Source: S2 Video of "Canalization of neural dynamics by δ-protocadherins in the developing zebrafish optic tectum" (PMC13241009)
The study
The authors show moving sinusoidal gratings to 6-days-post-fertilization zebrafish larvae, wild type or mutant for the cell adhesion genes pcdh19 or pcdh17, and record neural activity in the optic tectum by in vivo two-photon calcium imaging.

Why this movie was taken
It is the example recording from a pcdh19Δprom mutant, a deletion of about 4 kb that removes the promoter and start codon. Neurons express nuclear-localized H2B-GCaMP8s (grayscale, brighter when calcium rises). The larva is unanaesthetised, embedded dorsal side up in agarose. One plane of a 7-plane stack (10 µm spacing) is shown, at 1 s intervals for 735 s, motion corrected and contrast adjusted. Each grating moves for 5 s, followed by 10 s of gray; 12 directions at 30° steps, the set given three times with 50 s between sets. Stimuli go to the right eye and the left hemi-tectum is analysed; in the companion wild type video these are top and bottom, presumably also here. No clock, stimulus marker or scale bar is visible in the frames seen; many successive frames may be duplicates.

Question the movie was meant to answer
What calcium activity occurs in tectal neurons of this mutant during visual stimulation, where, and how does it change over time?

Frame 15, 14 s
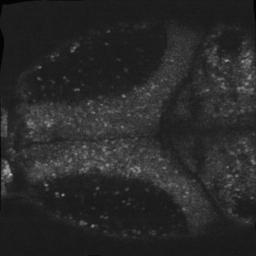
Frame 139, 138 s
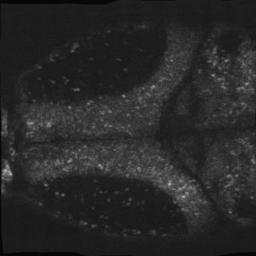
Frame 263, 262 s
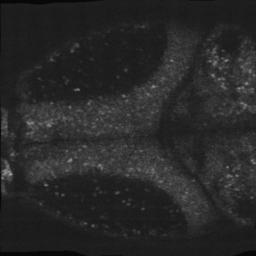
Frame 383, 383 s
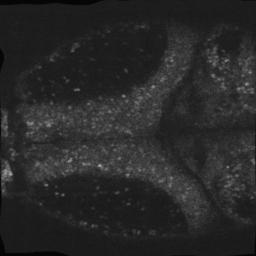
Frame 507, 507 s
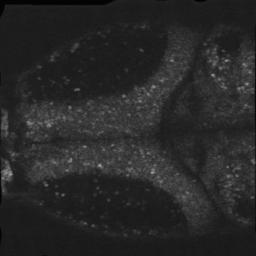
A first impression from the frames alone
Two groups of bend nuclei hand over near the start of each 230 s cycle: one carries the restart rises, the other switches on about 30 s later. Seen: in the kymograph line, rows at the neuropil edge and deeper are bright near 16-45 s and again near 493-513 s. A neighbouring row switches on at about 66, 294 and 523 s and stays raised through several 15 s intervals. In the close-ups, the brightest nuclei at 20-62, 272-293 and 504-507 s differ in part from those standing out at 83 and 314 s. Inference: the two 'extra' rises per cycle and the main sequence may be carried by partly separate cells, for example cells driven by a luminance or contrast change at screen restart and cells driven by motion. The second group begins close to when the wild-type rhythm is noted to begin (65, 295, 526 s). This would separate an unlabelled restart signal from grating responses, which matters for any tuning analysis.

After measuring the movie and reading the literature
Unlisted pre-grating events recruit partly separate tectal cells
Before each set of moving stripes this mutant fish's visual midbrain responds twice to something the Methods do not list, and about one in seven of its repeatably responding cells prefers those two moments to the stripes.

Two tests the claim most needs, the stimulus log and a wild-type movie with the same events, are unavailable, and one that could be run came out against a strong version. In this larva the maps of the two extra events are not reliably less like gratings than widely different gratings are like each other. An oddly oriented or otherwise different grating is therefore not excluded here.

What is seen is firm. The left tectum answers fourteen times per 230 s cycle, not twelve: two events come about 30 and 15 s before the first grating, in 3 of 3 cycles. Of 95 repeatable nuclei, 13 prefer these events, 63 the gratings and 19 are mixed. When cells were picked wholly on two cycles, 31 of 35 E selections kept the preference in the third, 26 of 35 under a stricter rule. Response size to one class does not predict the other. The image barely shifts at these times. The reader was right that the events are shared unevenly and that grating cells start about 30 s later. But this is a continuum, the cells lie intermingled, and 'hand over' is only sequence. Nor is a preference for two neighbouring events remarkable: two grating pairs recruit more cells here (49 and 41 selections against 35).

The same is seen in one pcdh19-10bp larva (27 of 135) and one pcdh17-5bp larva (15 of 93), where the extra maps differ from gratings more clearly, though borderline for E2 in pcdh17. Wild-type S1 has 0 of 89 and no extra events. That looks like a mutant effect, but Fig 1F shows two responses before each set in a wild-type larva. I infer that a screen event, missing or ineffective in S1, is more likely than genotype.

The cause is untested. Brightness change, screen restart, object or grating cannot be told apart, and a slow second rise that I first took as a clue did not hold up against grating rise times. Small rises outside the left tectum occur in single cycles, and eye movement was not measured.

That tectal cells divide among stimulus classes is known (PMC11864986). What remains is a caution about these recordings. The paper plots the events without naming them, its 180 s averages mostly exclude them, and decay from the second can reach the first grating: it produced a false negative correlation in my own first analysis, and cell 212 in Fig 1G starts high and falls. Whether this alters the published tuning was not tested.

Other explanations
1) Extra gratings, listed or otherwise. Not excluded in this movie: E2 reaches r 0.58 and E1 0.37 with one grating, and the bootstrap includes zero. Against in the others: 10bp differences 0.16 (0.04-0.29) and 0.26 (0.15-0.37); pcdh17 0.16 (0.02-0.32) and 0.14 (0.00-0.30, borderline). Best matches 0.25-0.52 there; gratings' own best matches 0.77-0.95. Probability 0.25.
2) Mutant-specific spontaneous or anticipatory activity. For: 3 of 3 mutant movies, 0 of 1 wild-type movie. Against: fixed timing from cycle 1; gap responses in one wild-type larva of Fig 1F. Probability 0.07.
3) Same cells responding in proportion. Against: Spearman 0.04 (dprom, p=0.74), -0.02 (10bp, p=0.80), 0.17 (pcdh17, p=0.10). Partly true of the mixed cells: 19 of 95, 21 of 135, 19 of 93. Probability 0.04.
4) Tissue shift, light leak, display scaling; probability 0.02.
5) Selection effect: any adjacent grating pair also yields held-out cells. The E pair ranks 3rd of 12 pairs tested in dprom (35; top 49 and 41), 1st in 10bp (76; next 44) and pcdh17 (43; next 28). So E is tuned-to much as grating directions are; a separate cell class is not shown.
6) Eye or body movement locked to a screen event: untested. Probability 0.05.

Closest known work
Nearest: PMC11864986 (passages opened). Larval tectum, H2B-GCaMP6s, gratings, dots, looming and ON/OFF ramps; 17 functional types in five classes (local motion, ON, OFF, looming, grating). Same: different tectal cells prefer non-grating and grating stimuli. Differs: stimuli known; not these mutants. PMC8568047 (passages opened): loom, dim and checkerboard responses, with cells responding to both concentrated in tectum; no grating comparison in the passages read. PMC8777272 and PMC3432856: abstracts in search only. Left as new: only that two unlisted events exist in these recordings and that cells share them unevenly in three mutant larvae.

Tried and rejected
Slow E2 ramp as a sign of a growing object: not supported by per-cycle rise times; withdrawn. Compact E patch (x-spread 19-29 px vs 26-39 for gratings in dprom; ranges touch): kept as description only. Negative E2 vs first-grating correlation (-0.19 to -0.23) became +0.06 to +0.34 with a decay-kernel model: calcium decay. Rostral-to-caudal shift from E1 to E2: rho -0.62, p=0.006, 18 cells here, but -0.01 and -0.06 in 10bp and pcdh17. Position difference of E and grating cells: p=0.75, 0.35, 0.93. First held-out test used a reliability filter from all cycles; replaced by a check. Comparing E with the average over all gratings (0.17-0.37 vs 0.42-0.60) favoured separation because gratings include near neighbours; replaced by gratings 90 deg or more apart, which removed significance in dprom. No near-duplicate frames among decoded every-second frames. Checks failed on script errors.

